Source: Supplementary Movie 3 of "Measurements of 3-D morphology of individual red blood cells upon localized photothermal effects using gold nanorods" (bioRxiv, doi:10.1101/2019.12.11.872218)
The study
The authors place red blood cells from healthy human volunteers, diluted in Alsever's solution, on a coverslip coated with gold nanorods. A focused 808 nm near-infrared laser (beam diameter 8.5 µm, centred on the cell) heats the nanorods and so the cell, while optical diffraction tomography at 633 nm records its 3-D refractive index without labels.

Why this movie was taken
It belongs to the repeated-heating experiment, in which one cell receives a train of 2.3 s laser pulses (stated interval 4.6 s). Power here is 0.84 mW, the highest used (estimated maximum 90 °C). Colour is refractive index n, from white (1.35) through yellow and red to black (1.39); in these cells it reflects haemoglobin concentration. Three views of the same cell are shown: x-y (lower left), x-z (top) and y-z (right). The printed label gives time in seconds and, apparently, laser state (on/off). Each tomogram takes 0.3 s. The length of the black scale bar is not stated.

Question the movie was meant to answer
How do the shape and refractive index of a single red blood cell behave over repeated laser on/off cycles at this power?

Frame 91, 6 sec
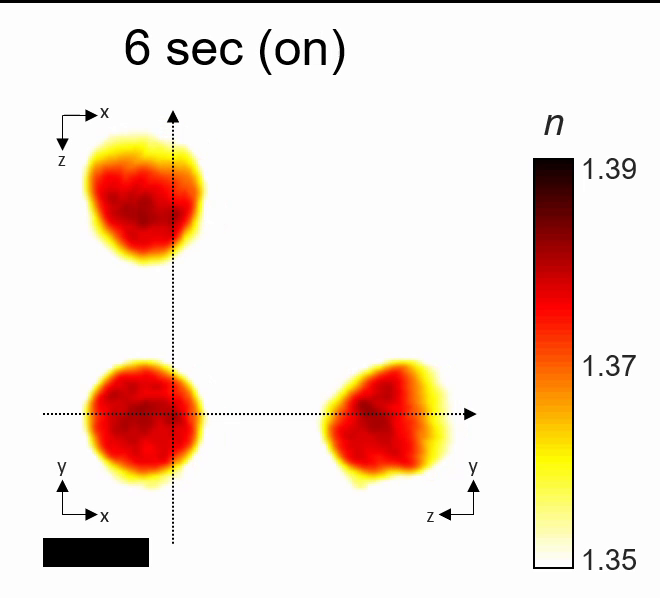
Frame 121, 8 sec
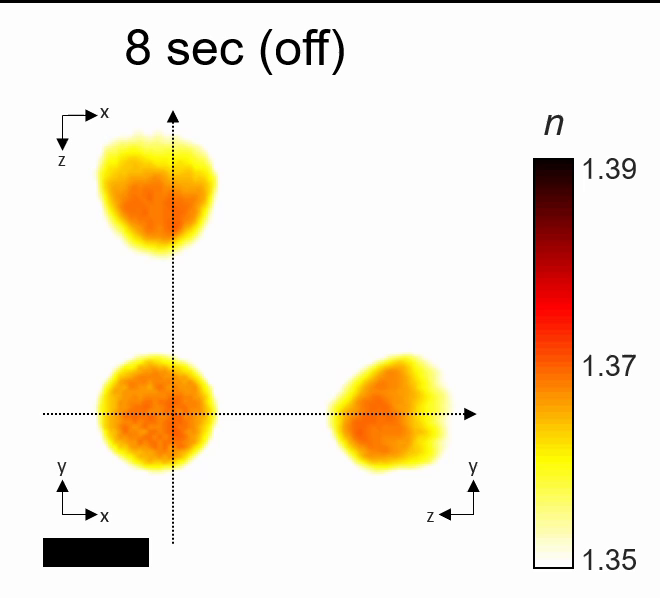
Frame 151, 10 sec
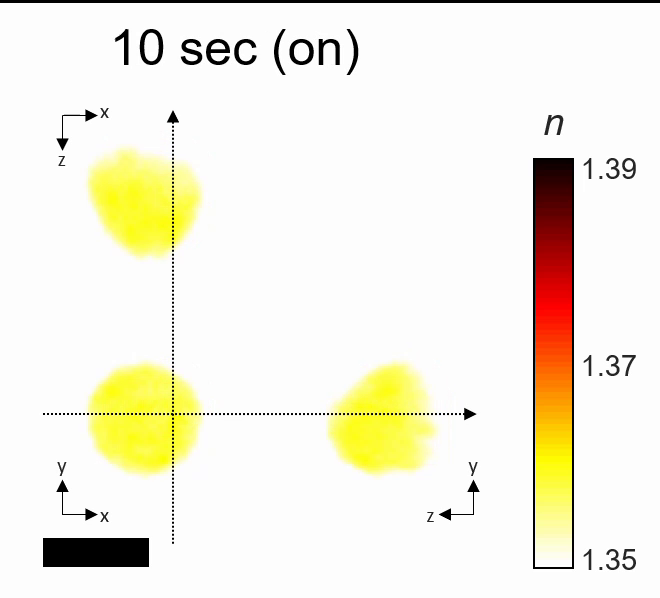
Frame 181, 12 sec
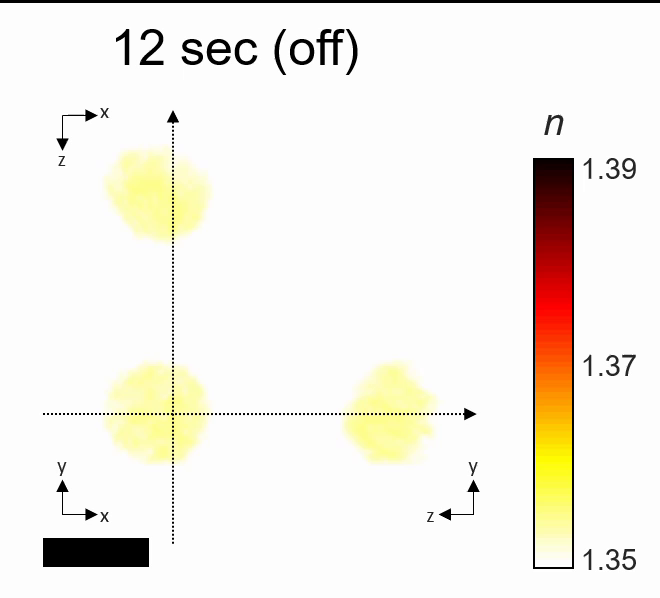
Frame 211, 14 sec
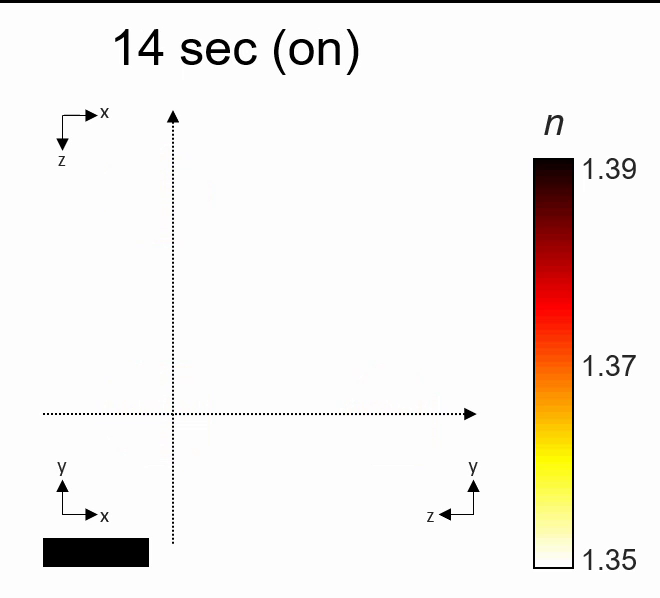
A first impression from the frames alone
The cell empties at a nearly constant fractional rate, whether the laser is on or off. Seen: the interior falls from about 1.376 (6 sec, on) to 1.368 (8, off), 1.359 (10, on) and 1.354 (12, off), stays nearly uniform, and the outline does not swell. Inference: if the medium is near 1.34 (my assumption), the excess index is multiplied by about 0.7 to 0.8 at every step, roughly a single exponential with a time constant of 6 to 7 s. That fits a well-mixed sac draining soluble haemoglobin through an opening of fixed total area. The opening neither reseals in the off phases nor clearly widens with later pulses. A burst or a large tear should empty a cell this small much faster. A fixed, slow, pulse-independent leak in a single heat-damaged cell is a specific and testable result.

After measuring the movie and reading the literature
A heat-ruptured red cell drains over several seconds
After repeated laser heating, one red blood cell pales evenly over several seconds while roughly keeping its outline, and it goes on losing haemoglobin with the laser off, but four usable snapshots cannot show that the rate is constant.

Once a red cell is lysed, haemoglobin leaves as a sudden jet or by slower escape through a hole. This movie catches one heat-lysed cell part-way through, and the first reader proposed draining at a fixed rate regardless of the laser. The tests that would decide this, raw dry mass over time and stopping the laser after lysis, cannot be run here. The one available comparison goes against equal rates in the raw data.

The fall itself is real. The file holds ten stills, each repeated thirty times. Inverting the printed colour bar gives core indices of 1.3774, 1.3671, 1.3578 and 1.3537 at 6, 8, 10 and 12 s, in agreement across three views. The interior is even, and the outline changes little at a level scaled to brightness, so swelling cannot be the main cause. The cells in both other movies, one at the same power, stay intact.

Loss continues with the laser off in two of two measurable off intervals: 20-26% of the excess index each, for an assumed medium of 1.337. This is the secure part. In Fig. 4c, seven of seven collapsing cells likewise fall across an off interval. The opening therefore does not close promptly on cooling; its cause and size are untested.

"Nearly constant" is weaker. The rates are 0.129 (off), 0.161 (on) and 0.095 /s (off). Only one on interval is unclipped. Intact cells read 0.0004-0.0008 lower during heating; about 0.0012-0.0016 would be needed to nearly equalise the rates. The measured bias thus covers part of the spread, and the movie cannot separate a fixed leak from one somewhat faster when hot, or one that slows. The time constant is 4.6-9 s, mainly because the medium index is unknown.

The paper calls these cells "burst" and plots volume, counted above 1.350. For this cell that measure would fall to zero while the outline persists, so the plotted collapse probably reflects paling ghosts at least in part. Against a direct link, no plotted trace matches this cell's timing. Fig. 4e leaves burst cells near 0.3 of starting dry mass, a hint of a plateau or baseline that argues against simple decay to zero.

The nearest paper opened reports expulsion of about half the cytosol in about 1 s with contraction after electroporation. The present cell is slower once visible, though an earlier jet could be hidden by clipping. What is left as new is one approximate decay time in one cell; draining of lysed red cells is otherwise expected.

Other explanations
Rivals 1 and 2 modify the main explanation and can overlap; percentages are not exclusive.
1. Leak faster when hot. For: 0.161 /s on against 0.129 and 0.095 off. Against: one on interval; a thermal reading bias covers part of the difference. 40%.
2. Slowing leak (partial resealing or retained residue). For: the last interval is slowest at medium 1.335-1.340; Fig. 4e puts the burst cells near 0.3 of initial dry mass at the fifth pulse although they lysed at different times, which suggests a plateau or phase baseline. Against: the ordering depends on the medium index (at 1.346 the last interval is no slower than the first); the display hides everything below 1.35. 25%.
3. Fast initial jet, then slow drain. For: known in other lysis. Against: nothing; it would fall at 4>6 s, which is clipped. 25%.
4. Swelling at constant dry mass. Against: size test. Under 5% as the main cause.
5. Display or reconstruction artefact. It explains the blank at 14 s and black at 2-4 s, not the fall from 6 to 12 s. 5%.
6. Detachment or defocus. Against: all three views keep shape and height. Under 5%.

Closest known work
Nearest opened: PMC10097772. Single electroporated red cells lose about 55% of cytosol in about 1 s as a jet with contraction; it cites abrupt photohaemolysis and a 10-20 nm hole in hypotonic ghosts, and calls diffusive efflux much slower. Same: single-cell efflux to a ghost. Different: trigger, contraction, time scale; no refractive-index decay. Left as new here: an approximate 5-9 s index decay in one heat-lysed cell, continuing in off phases.
PMC11987960 (opened): surfactant haemolysis kinetics of suspensions, minutes; pore size discussed; not single cell.
PMC4699194, PMC5737108 (title and abstract opening only): tomography of ethanol-treated red cells; chemical haemolysis by gold nanorods.
Nine searches (18-20, 24-26, 28-30) found no paper on single-cell haemoglobin decay across heating pulses; older haemolysis work is largely outside this open collection.

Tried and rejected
Spliced or repeated frames: each state is simply held for 30 frames.
Swelling as the main cause: size test at scaled levels.
Reading the 14 s blank as an empty cell: rejected, display floor 1.35.
Using 4>6 and 12>14 s to test the on rate: bounds only, clipped.
Estimating the medium index from constant size: favours 1.340-1.343 but is degenerate with slight swelling.
Matching the cell to a Fig. 4c trace by sweeping the threshold: no convincing match.

